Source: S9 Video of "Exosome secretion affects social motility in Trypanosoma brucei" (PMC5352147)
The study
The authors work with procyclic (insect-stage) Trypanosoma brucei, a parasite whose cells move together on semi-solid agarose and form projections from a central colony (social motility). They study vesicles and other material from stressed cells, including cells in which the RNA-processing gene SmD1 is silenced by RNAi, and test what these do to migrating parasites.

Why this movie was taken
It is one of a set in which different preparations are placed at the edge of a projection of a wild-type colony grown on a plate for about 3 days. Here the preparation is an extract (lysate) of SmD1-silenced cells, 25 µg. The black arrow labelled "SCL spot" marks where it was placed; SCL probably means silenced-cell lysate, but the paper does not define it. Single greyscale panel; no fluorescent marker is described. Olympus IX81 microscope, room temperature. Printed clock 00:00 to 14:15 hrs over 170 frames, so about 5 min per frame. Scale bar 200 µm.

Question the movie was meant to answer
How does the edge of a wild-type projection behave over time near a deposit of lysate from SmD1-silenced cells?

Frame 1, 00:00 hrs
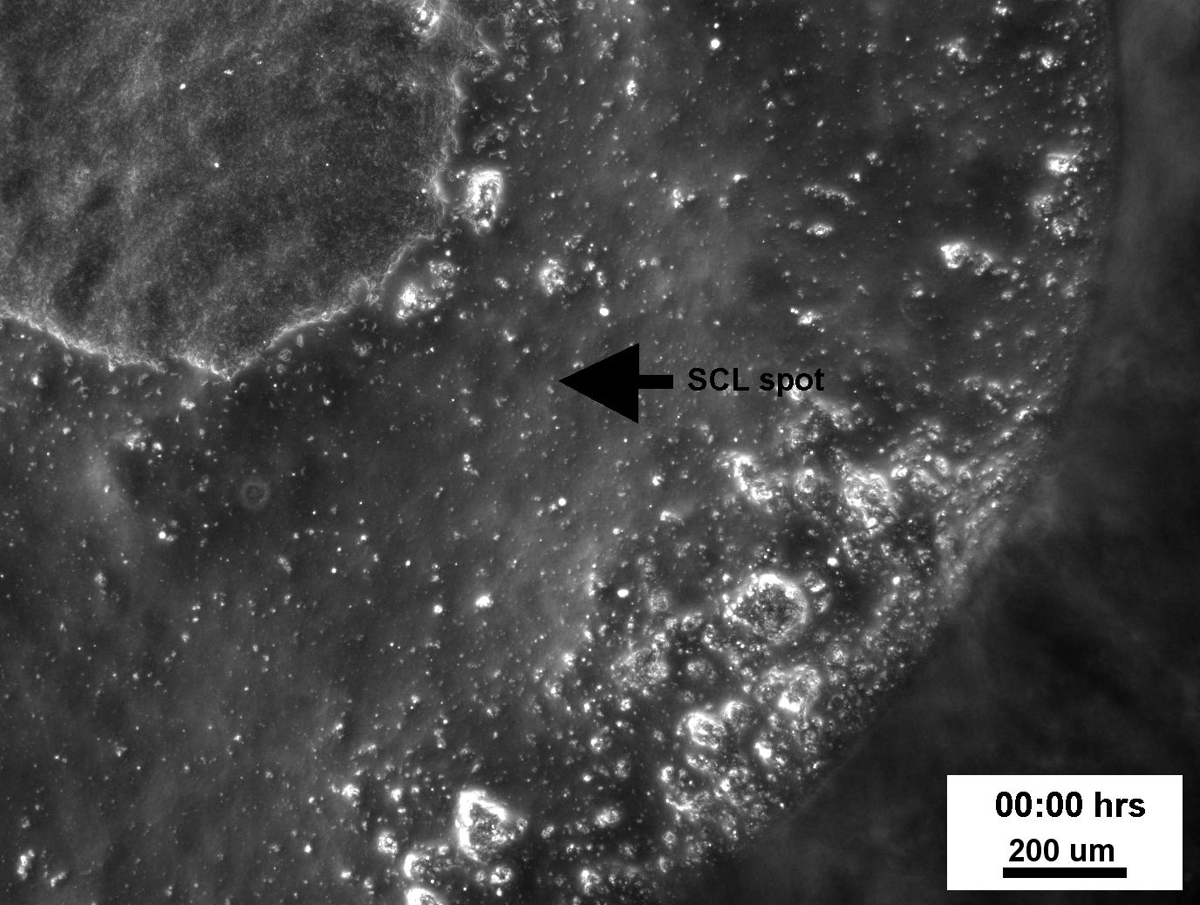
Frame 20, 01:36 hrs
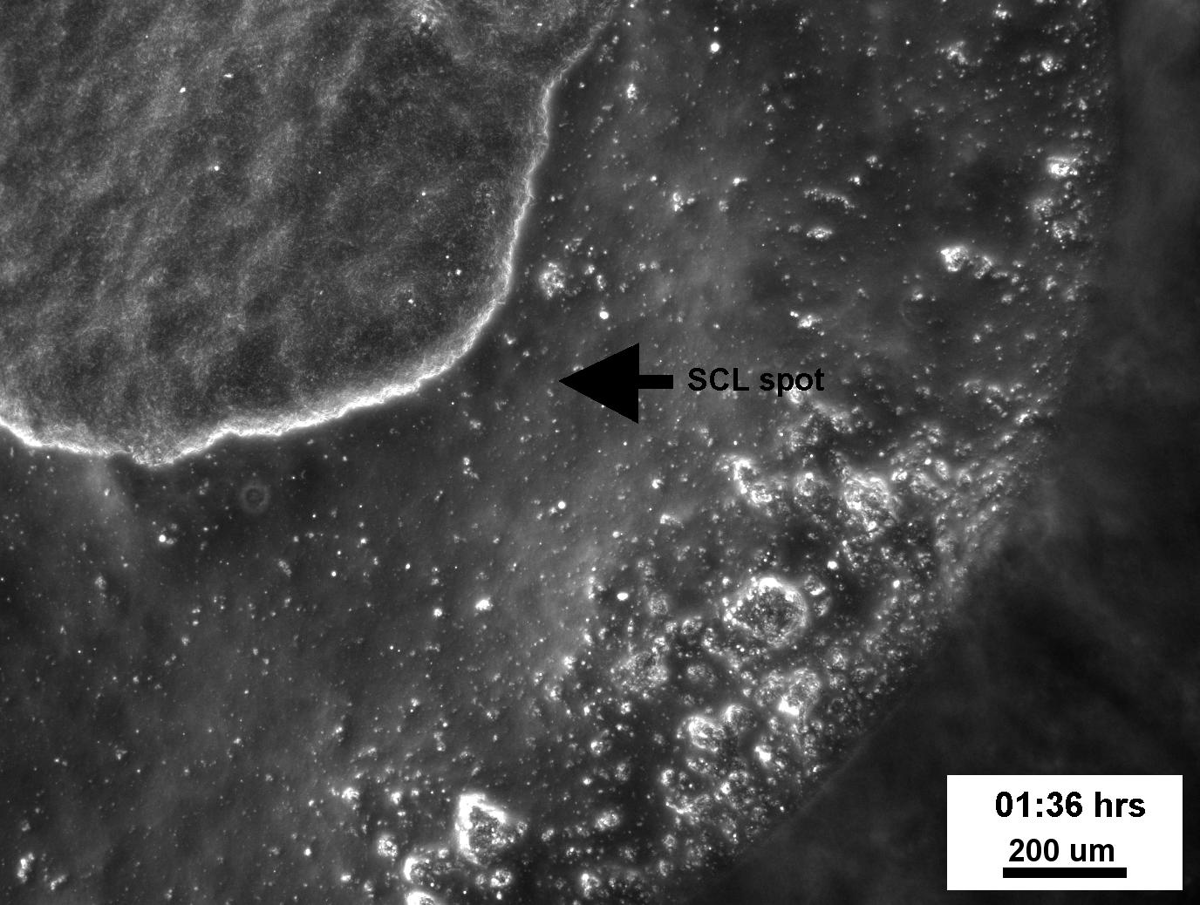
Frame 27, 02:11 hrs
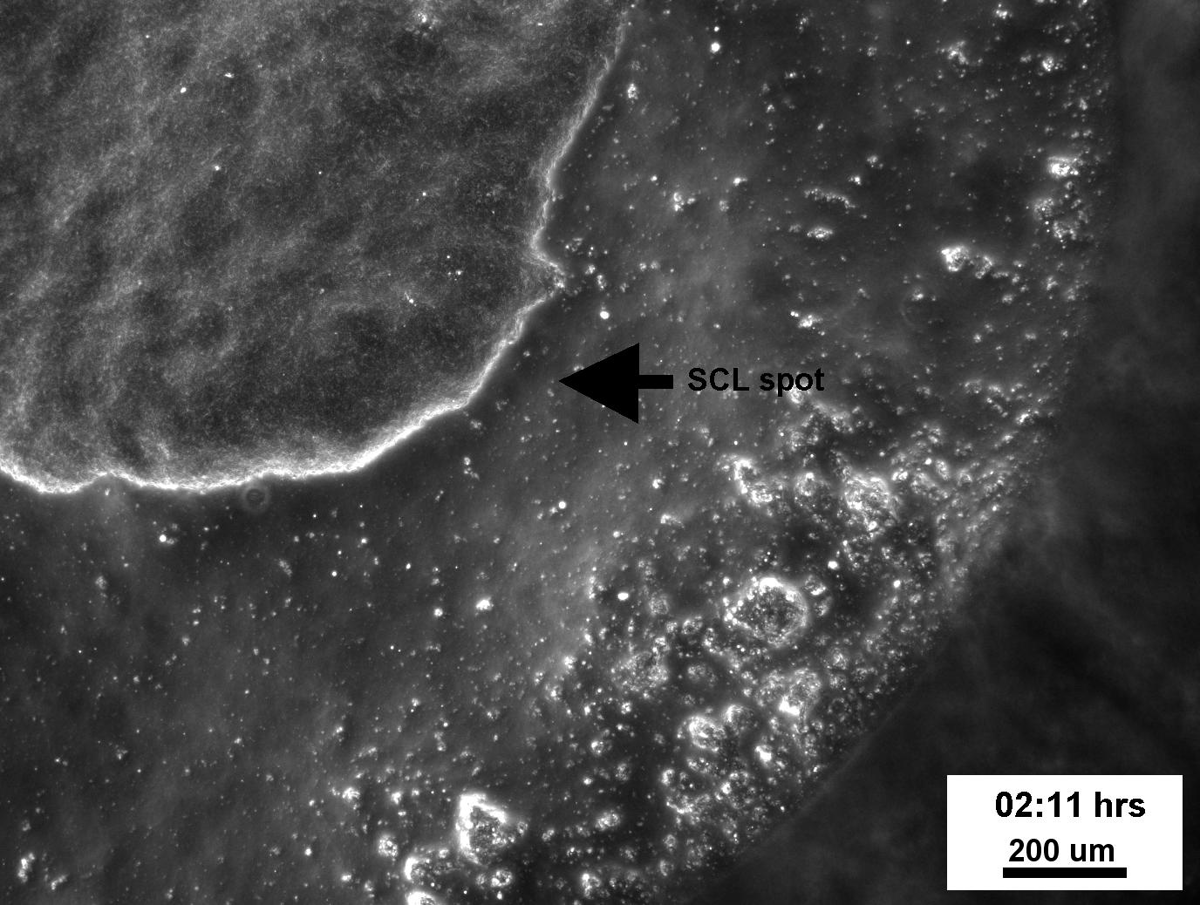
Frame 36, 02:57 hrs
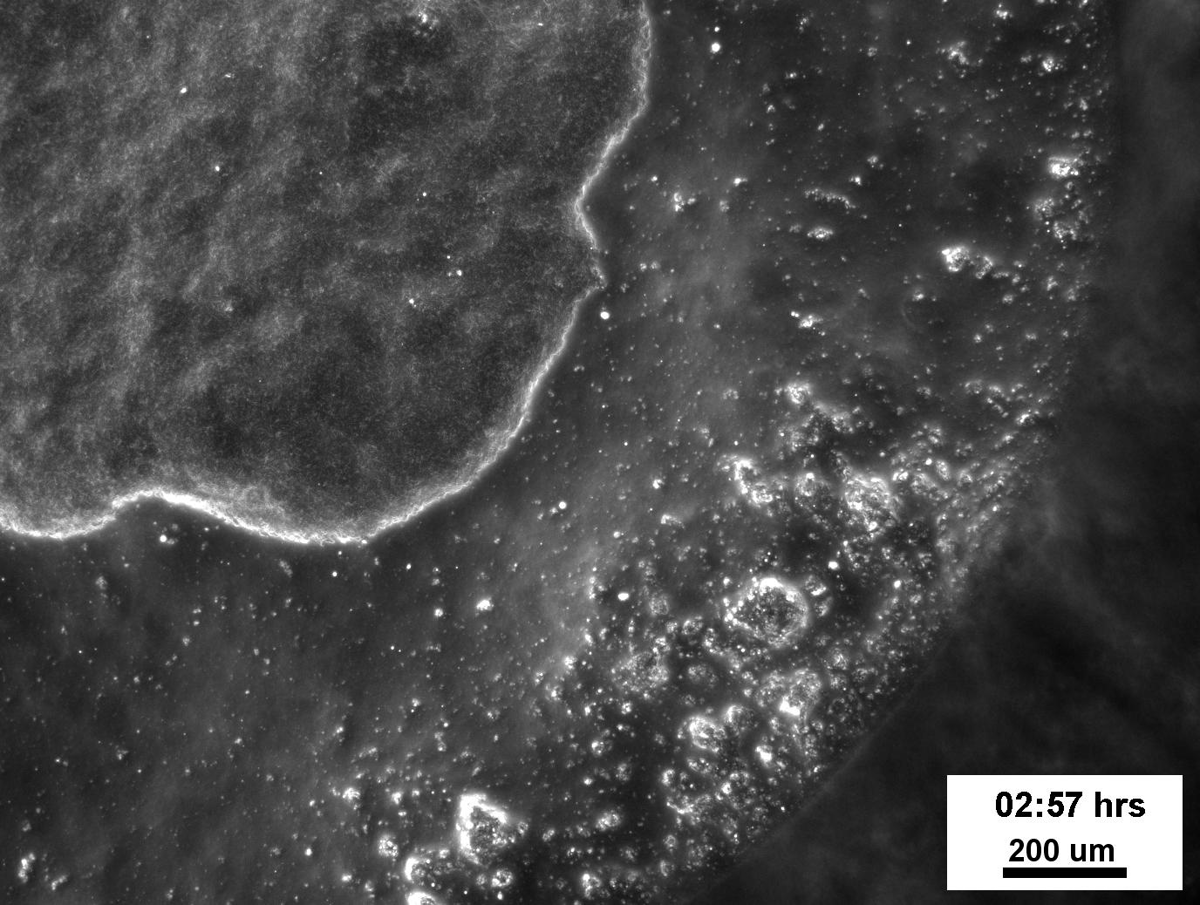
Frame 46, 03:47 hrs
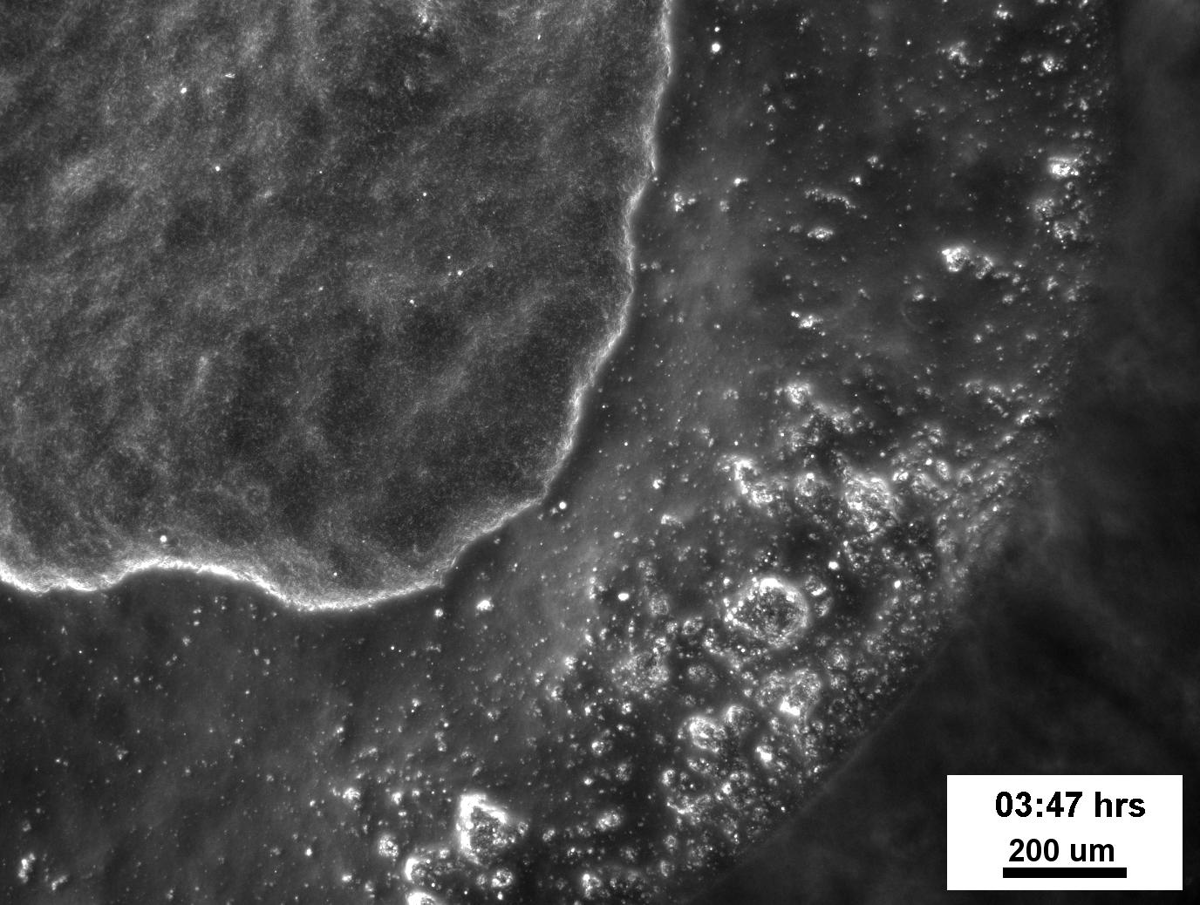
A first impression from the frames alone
Whole lysate of SmD1-silenced cells does not make the community withdraw, even over its densest clumps. The parasites enter, cover and cross the deposit for 14 h, and no stretch of edge measurably retreats. The notes report that a companion front facing intact exosomes withdraws after 2-3 h. If the two are comparable, the repelling activity may need intact or concentrated secreted vesicles rather than stressed-cell contents in general. Dilution, degradation or masking in whole lysate remain possible (inference).

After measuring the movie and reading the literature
Parasites crawl over stressed-cell extract without retreating
In the one movie of this kind, a swarm of insect-stage trypanosomes spreads for 14 hours over an extract of stressed cells, as fast over its thickest clumps as on open ground, and never backs away; the paper already reports and explains this, and the movie cannot show why.

Wild-type procyclic trypanosomes were filmed beside a drop of lysate from SmD1-silenced cells. The first reader said that the colony covers the deposit and never retreats, and suggested that repulsion needs intact or concentrated vesicles. The cause cannot be tested here: there is no vesicle-matched or spiked lysate, no buffer drop and no replicate on film.

The observation holds in this one movie. Living colony was separated from still deposit by local movement. Covered area rose from 0.47 to 2.28 mm2 with none of 168 steps negative. At two middle thresholds the lasting losses were none and one 36 um rim patch, re-covered later. A looser threshold gave a 383 um patch, but it lay ahead of the visible front; a stricter one gave four patches of 35-58 um, two unrecovered, lying behind the front at the picture border. The measure can see retreat: about 1,200 um in the reversed movie and 186 um beside exosomes in S4, against 6.5 um beside serum in S3.

The front crossed the densest clumps at about 125 um/h, against 115 um/h on open ground. Coverage is incomplete, however: it crept at 36-40 um/h around a sparser pocket, almost stalled there for about six hours and left part bare. It also slowed at the rim. Wetting or relief is a possible cause (inference, untested).

The comparison with exosomes is uneven. Withdrawal is seen in one of the two movies called retractions. S4 used less protein in a much smaller field. In S8 the front never fell more than 7 um below its furthest point on three lines, and then grew past the drop; an earlier retreat would be unrecorded. Of three preparations expected not to repel, none showed withdrawal, although S7 rests mainly on the eye.

The finding is not new. The paper states that lysates showed no repulsive activity, citing this movie, and that only intact exosomes transmit the signal; its Discussion already says the signal may be in lysate but need exosomes for delivery. Fig 11C shows SmD1 lysate, wild-type lysate and NP40-damaged exosomes on plates. The later papers opened do not retest it in the passages read.

Vesicle integrity is the best-supported cause (about 45%), but dosing by protein leaves dilution open (about 35%). Score low: confirmed, ordinary and already in the source.

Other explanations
1. Dilution: 25 ug of whole-cell lysate holds far less vesicle cargo than 25 ug of exosomes. For: dosing by protein mass. Against: NP40-treated exosomes (25 ug) keep the mass yet do not divert, though detergent is a confound. 35%, not excluded.
2. Degradation or masking of the signal in lysate: no test for or against. About 8%.
3. Drop mechanics (wetting, rims, dried ridges) steer the front and differ between drops. For: slowing here is at the rim and pocket, not the clumps; S7 and S8 drops have large ridges. Against as the whole cause: S4 really withdraws and the plate assay was repeated. About 7%.
4. Weak repulsion confined to the pocket. For: stall of about 6 h and a bare remnant. Against: deposit is sparser there and the front later advances. About 5%, not established; no local chemistry is available.
5. Movie artefact. Largely rejected: drift at most about 2.5 half-size pixels and no duplicated frames.

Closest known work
PMC5352147 (opened, passages, two long sections and figures): same movie, same finding, same interpretation; no edge measurement. What is left as new is only the measurement: speed over clumps, slowing at pocket and rim, and no measurable withdrawal in S8. PMC8807625, Shaw 2022 (passages opened): cites exosomes as repellents; conditioned medium repels but loses this on dialysis, pointing to small metabolites; no SmD1 lysate in the passages seen. PMC7426175, DeMarco 2020 (passages opened): hypotonic E. coli lysate has no chemotactic effect, boiled lysate repels; similar assay, bacterial material. PMC10482365, 2023 review (passages opened): restates the exosome repulsion; no lysate test in the passages seen. PMC11653114 (search listing only): colony-shape metrics.

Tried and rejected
Threshold 5 patch at frames 62-89 (383 um): mask leakage ahead of the visible front. Threshold 8 border patches: read as low activity inside the colony, not checked frame by frame. First scale-bar reading, 225 px, corrected in a check. S8 frames 1-58 area mask (1,233 um) followed changing components; replaced by line tracking. S7 area mask (189 um) merged drop and colony; line tracking failed on 3 of 4 lines (apparent 294-641 um drops from quiet colony interior, not edge) and worked on 1 (4 um). S6 area value of 55 um at frame 5 was not seen on 4 of 4 lines (at most 7 um). S8 has a stage jump at frame 60, so its halves were treated apart.

